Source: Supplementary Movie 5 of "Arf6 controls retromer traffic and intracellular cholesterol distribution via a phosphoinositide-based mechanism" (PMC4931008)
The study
The authors use mouse embryonic fibroblasts (MEFs) in which the small GTPase Arf6 can be deleted by tamoxifen-induced Cre, and ask how Arf6 relates to membrane traffic, phosphoinositides and the distribution of cholesterol in the cell.

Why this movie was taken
It is the wild-type (Arf6-expressing) member of a pair; the other movie shows an Arf6 knockout cell. The immortalized MEF expresses GFP-SNX6, a fluorescent sorting nexin. SNX6 belongs to the membrane-deforming part of retromer, a complex involved in forming tubulo-vesicular carriers from endosomes for transport to the trans-Golgi network. Live spinning-disk confocal imaging at 37 °C, 60x objective, 100 ms exposure, 48 h after transfection. Single panel, one channel, shown in grey with inverted contrast, so GFP signal appears dark on a light background. The printed clock runs from 0 to 119 s. Scale bar 10 µm.

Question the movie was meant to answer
In a cell with Arf6, where is GFP-SNX6, what shapes do the labelled structures take, and how do they move and change over about two minutes, including the number, length and persistence of any tubules?

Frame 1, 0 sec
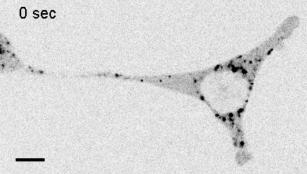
This fibroblast sorts endosomal cargo with a machinery that includes SNX6. In other work, SNX6 cycles between the cytosol and endosomes. There it pairs with SNX1 or SNX2, and their BAR domains help bend phosphoinositide-bearing membrane into narrow tubules. These pinch off as carriers and can move along microtubules toward the trans-Golgi network, partly through SNX6's link to dynein-dynactin. Arf6 acts on membrane recycling and phosphoinositide synthesis, so this Arf6-expressing cell shows the baseline against which its loss can be judged.

Both SNX6 pools are visible now: a faint cytosolic haze fills the cell body and its processes, while strong GFP-SNX6 signal marks discrete membrane structures, probably endosomes. The nucleus largely excludes the protein. Endosomes crowd the cytoplasm beside the nucleus, especially at the bases of the upper and lower processes, and a few sit along the long, thin process reaching toward a neighbouring cell. Most are compact and round. A few look elongated, and could be short tubules or touching endosomes that the microscope cannot separate. No long tubule is evident, but a single optical section could miss short-lived or out-of-plane ones, and movement cannot yet be judged.

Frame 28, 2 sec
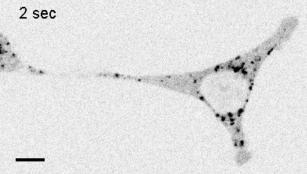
The endosomes in this cell are mostly holding position while the smaller ones jostle locally, which suggests that few are in sustained motor-driven transport over these two seconds. The largest GFP-SNX6 structures beside the nucleus and in the lower process barely shift, probably because crowding, size or tethering restrains them. Among the smaller ones, members of the cluster at the base of the lower process change spacing and separate into clearer neighbours. This fits short-range movement but does not show that one endosome divided.

In the long process, one small endosome ends slightly less than a micrometre farther from the nucleus, a step too short to tell motor transport from jiggling. Two others nearer the nucleus fade, most simply because they left the thin optical section, although SNX6 loss from the membrane is possible. The elongated structure in the upper process persists, but could still be a short tubule or adjoining endosomes. No long tubule grows out.

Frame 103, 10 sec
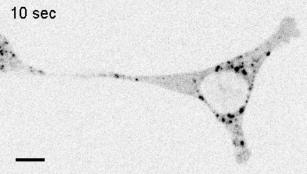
One small endosome at the base of the upper process visits another GFP-SNX6 structure, the clearest transport event so far. It travels about 2.5 µm away from the nucleus between 4 and 8 s, touches a faint structure about 2 µm across, then heads back about 2 µm by 10 s. A reversal like this fits opposing motors on microtubules; whether the two membranes fuse or merely touch cannot be told. The structure it meets changes from an arc to a near-ring by 3–4 s and then to a V. It could be a curved tubule or the SNX6-coated part of a larger endosome.

The elongated structure in the upper process first reaches about 4 µm at 2–4 s, then loses its tipward part after 5 s and is compact by 8 s. A short tubule may have retracted or shed its outer part, but no carrier is seen leaving, and adjoining endosomes could look similar.

Below the nucleus, endosomes regroup into a tighter row, while the largest stay put. In the long process, one endosome steps almost a micrometre outward near 10 s and a fainter one creeps about 2 µm the same way.

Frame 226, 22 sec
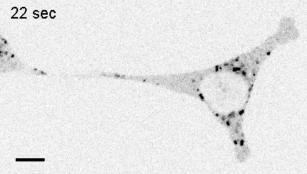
A small endosome in the long process makes the first clear motor-like run, and makes it in both directions. It moves almost 5 µm away from the nucleus between 13 and 16 s, at about 2 µm/s, pauses beside another endosome, then runs about 4 µm back within little more than a second, near 19 s. Such speed and reversal fit kinesin and dynein alternating on microtubules; in other cells GFP-SNX6 structures also run both toward and away from the trans-Golgi network (PMC2714578). The endosome it visits separately creeps nearly 3 µm toward the nucleus.

At the base of the upper process, the V-shaped structure flattens into a streak nearly 3 µm long by 13 s, and two separate spots lie there by 16–18 s. A tubule dividing would fit, but so would two endosomes drawing apart.

Beneath the nucleus, the large central endosome turns weak and diffuse by 20 s while its neighbours persist, best explained by drift out of the thin section. In the lower process, a weak endosome becomes strong by about 16 s. Above the nucleus, crowded endosomes draw into a short bar; no long tubule extends.

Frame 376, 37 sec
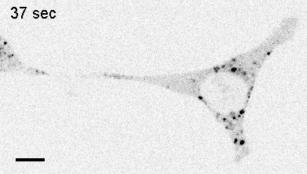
The endosomes above the nucleus change from an elongated to a compact arrangement. The short bar holds its shape until about 27 s, then becomes one rounded, strong GFP-SNX6 structure by 30 s and stays that way. Endosomes drawing together, fusion, or a short tubule retracting could all produce this. Beside it, two strong spots give way to a wavy chain of small ones by 30 s that later weakens, which could be remodelling into smaller carriers or neighbours turning within the section.

Beneath the nucleus, the blurred endosomes regain distinct spots by about 27 s, which supports focus drift over lasting SNX6 loss. At the base of the lower process, one becomes a bar about 2 µm long by 30 s, bends into a hook by 34 s, and gives way to faint separate spots by 36–38 s. A short-lived curved tubule is possible, though clustered vesicles could look alike. The pair farther down barely moves.

In the long process, two endosomes move toward the nucleus as they fade: one creeps about 2 µm before it is lost near 35 s, and the one that ran earlier pauses, then shifts about 2 µm after 35 s.

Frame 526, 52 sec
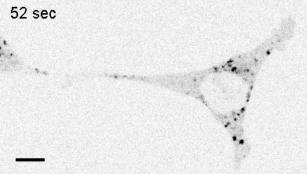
The endosomes above the nucleus regain an elongated shape, so compaction there was reversible. The rounded structure stays compact until about 42 s, then lengthens and looks two-lobed from 47 s. This weakens lasting fusion as the explanation for the earlier bar; adjoining endosomes turning or separating fit both changes, though a short SNX6-coated bud or tubule is possible. Just above it, a fainter endosome gives way to a strong, irregular cluster.

At the base of the long process, the endosome on the nuclear edge weakens steadily from about 45 s and is nearly lost by 52 s. Its neighbours stay strong, so it probably left the section or lost SNX6. Below the nucleus, small endosomes spread into a diagonal row, while the pair farther down barely moves.

In the thin rim opposite the long process, GFP-SNX6 alternates between beads and a streak up to about 5 µm long, probably a confined row of endosomes rather than a proven tubule.

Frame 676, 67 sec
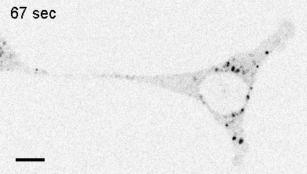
The endosomes stay largely anchored while a few change place or neighbours. Above the nucleus, a small GFP-SNX6 endosome at the far end of a row probably moves about 3 µm toward the base of the upper process, covering roughly 2 µm of this after 65 s. Such a burst fits motor transport, although identity is uncertain in this crowd. The elongated structure nearby persists; by 67 s a strong endosome sits against it, with no clear evidence of budding. The irregular cluster above becomes compact by 55 s, then lengthens again.

Below the nucleus, small endosomes align into a thin, beaded diagonal near 57 s, which blurs by 60 s. They may briefly share a microtubule track, but a short-lived tubule is possible. The streak in the thin rim resolves mainly into one bead by 60 s, favouring separate endosomes there.

At the base of the long process, the faded endosome's signal returns by 57 s and weakens again, favouring focus shifts over lasting SNX6 loss. Farther out, endosomes fade without a visible destination.

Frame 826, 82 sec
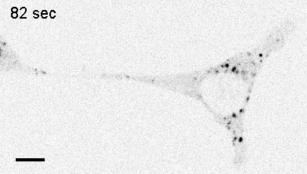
The smaller endosome of the lower-process pair sends out a curved GFP-SNX6 tail, the strongest tubule candidate so far. The tail points away from the nucleus, becomes clear at about 77 s and reaches nearly 3 µm at 78–80 s while its parent weakens. By 82 s it is shorter, with a faint spot at its far end. SNX-BAR coating of a growing tubule would explain this attached, tapering shape, and a carrier may be forming at its tip, but the two are still faintly joined. The pair's larger member also lengthens near 72–76 s, then rounds up.

In the long process, a small endosome pauses until about 76 s, then runs nearly 5 µm toward the nucleus by 82 s. In the upper process a strong endosome creeps about 2 µm inward, mostly after 72 s. Both directions fit dynein pulling, though slow cytoplasmic flow could carry the second. A weaker spot approaches this endosome from the nuclear side, moving about 1 µm after 78 s, so it did not bud from it.

Above the nucleus, two-lobed structures compact by about 77 s. Beneath it, the beaded diagonal separates into distinct spots, favouring a row of endosomes.

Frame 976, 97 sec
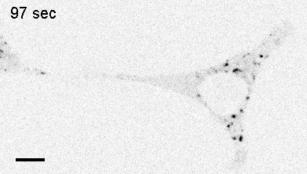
The endosomes keep remodelling locally, and the tail in the lower process is lost. Its far-end spot stays about 2 µm from the parent endosome while the join between them weakens after 86 s, and both are nearly gone by 92 s. Fission of a SNX6-coated tubule would fit, but the spot is not seen travelling away, so retraction or loss of focus remains possible. The pair stays anchored, its stronger member elongated.

In the long process, the inward-running endosome covers about 3 µm more by 87 s, then fades in the broad cytoplasm near the nucleus. Its whole run is about 8 µm long, a distance and direction that fit dynein-driven transport better than jostling. In the upper process, the endosome that had been creeping inward barely advances.

Above the nucleus, a two-lobed structure draws into a compact cluster by about 90 s, then stretches into a slightly arched bar nearly 3 µm long by 97 s; a short tubule or adjoining endosomes could produce it. Near the upper edge of the nucleus, another endosome becomes distinct by 85 s, then fades at 97 s. Below the nucleus, smaller endosomes briefly form an oblique pair at 95 s.

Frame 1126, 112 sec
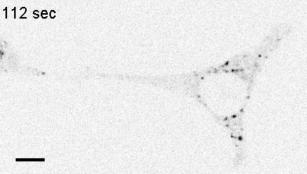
A small endosome beneath the nucleus parts from its neighbour, the clearest directed movement of this interval. The two GFP-SNX6 spots stay close until 102 s, then the upper one travels about 2.5 µm to the nuclear edge by 107 s and stops. Its neighbour barely moves, so a brief motor-driven run is more likely than local flow.

In the lower process, the pair's larger member rounds up by 102 s. The smaller one becomes a thin string, and by 112 s a faint bridge almost 3 µm long links it to its partner. This is a good candidate for a short SNX6-coated tubule, though closely spaced vesicles would look alike.

Above the nucleus, the arched bar straightens by 105 s and turns beaded by 110 s, favouring a row of endosomes; a tubule breaking up is possible, but no carrier leaves. Near the base of the long process, an endosome strengthens in place from about 105 s, by entering focus or gaining SNX6.

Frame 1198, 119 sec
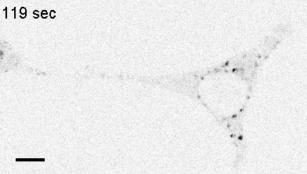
The endosomes are still reshaping over short distances as the movie ends, and the suspected tubules prove short-lived. In the lower process, the bridge between the paired endosomes persists until about 115 s, then shortens to a small spot that ends beside the smaller member by 119 s. A short GFP-SNX6 tubule retracting or dividing would fit, as would separating vesicles; no carrier visibly departs. Beneath the nucleus, the endosome that ran to the nuclear edge gives way to a faint, partly beaded streak about 4 µm long at 114–116 s, which then fades. This is a weaker tubule candidate, while its larger neighbour looks two-lobed from 116 s. The beaded bar above the nucleus shrinks to one compact endosome with weak neighbours. In the upper process, the formerly creeping endosome weakens in place.

Across two minutes, this Arf6-expressing cell keeps SNX6 mainly on compact, largely anchored perinuclear endosomes. A few endosomes in the processes make motor-like runs of up to about 8 µm, and brief tails or bridges of about 3 µm are probable but unproven tubules. Arf6's contribution requires comparison with the knockout.

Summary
In other work, SNX6 cycles between cytosol and endosomes, where SNX-BAR dimers bend membrane into cargo-carrying tubules. In this Arf6-expressing fibroblast, GFP-SNX6 marks compact endosomes crowded beside the nucleus, with fewer in the processes and a cytosolic haze that is weak over the nucleus (0 s). Most endosomes stay local while neighbours regroup, but a few travel. At the base of the upper process, one moves about 2.5 µm out to an arc-shaped structure, touches it near 8 s and returns. In the long process, one runs almost 5 µm outward at 13–16 s and about 4 µm back near 19 s, and another runs about 8 µm toward the nucleus, mostly at 76–87 s. These reversals and speeds fit microtubule motors; GFP-SNX6 structures move both ways in other cells too (PMC2714578). Tubule candidates are brief: an elongated structure in the upper process becomes compact by 8 s, a curved tail of nearly 3 µm grows from a lower-process endosome at 77–82 s, and a similar bridge appears there at about 112–115 s. Endosomal and cytosolic signals both fall by roughly three quarters over two minutes, so photobleaching probably explains much of the decline; it is not evidence of SNX6 dissociation.

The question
Partly answered. GFP-SNX6 sits mainly on rounded perinuclear endosomes throughout (0, 22, 52, 97 and 119 s). Most are confined to small local movements, while a few make runs of about 2–8 µm, the longest in the long process. Elongated shapes are few, usually about 3 µm or shorter; the longest candidates span 4–5 µm. Some last only seconds, while others persist or reform over tens of seconds. The tail at 77–82 s is the best tubule candidate because it stays attached to one endosome and tapers from it; the bridge at 112–115 s comes next, and the beaded streak at 114–116 s is weaker. Aligned vesicles could still look alike, so an exact tubule count or lifetime is not justified. No long, persistent tubule network or clear carrier release appears, although the tail leaves a separate-looking spot at its far end. One cell in one optical section cannot show what Arf6 contributes; that needs the knockout comparison.

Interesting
First, the lower-process pair looks anchored in each interval but ends roughly 2 µm nearer the nucleus; the upper-process endosome also shifts inward, mostly after 72 s. Slow cytoplasmic flow, process retraction or intermittent dynein pulling could explain this. The shift is fairly certain, the cause is not. Track endosomes with microtubules and a cytoplasmic marker, then acutely inhibit dynein or myosin II.

Second, the upper process's broad tip holds cytosolic GFP-SNX6 but few strong endosomes, and its outline changes between 0 and 52 s. Actin-rich protrusion might exclude endosomes. Endosome scarcity is fairly clear; exclusion is a guess. Volumetric imaging with actin and microtubule markers, plus actin perturbation, would test it.

Third, endosomes remain close to the nuclear edge, sometimes in rows. Tethering, microtubule tracks or simple confinement in thin cytoplasm could hold them there. The arrangement is clear, tethering uncertain. Image microtubules, ER and the nuclear envelope, then test whether microtubule depolymerization or disrupted ER contacts releases them.

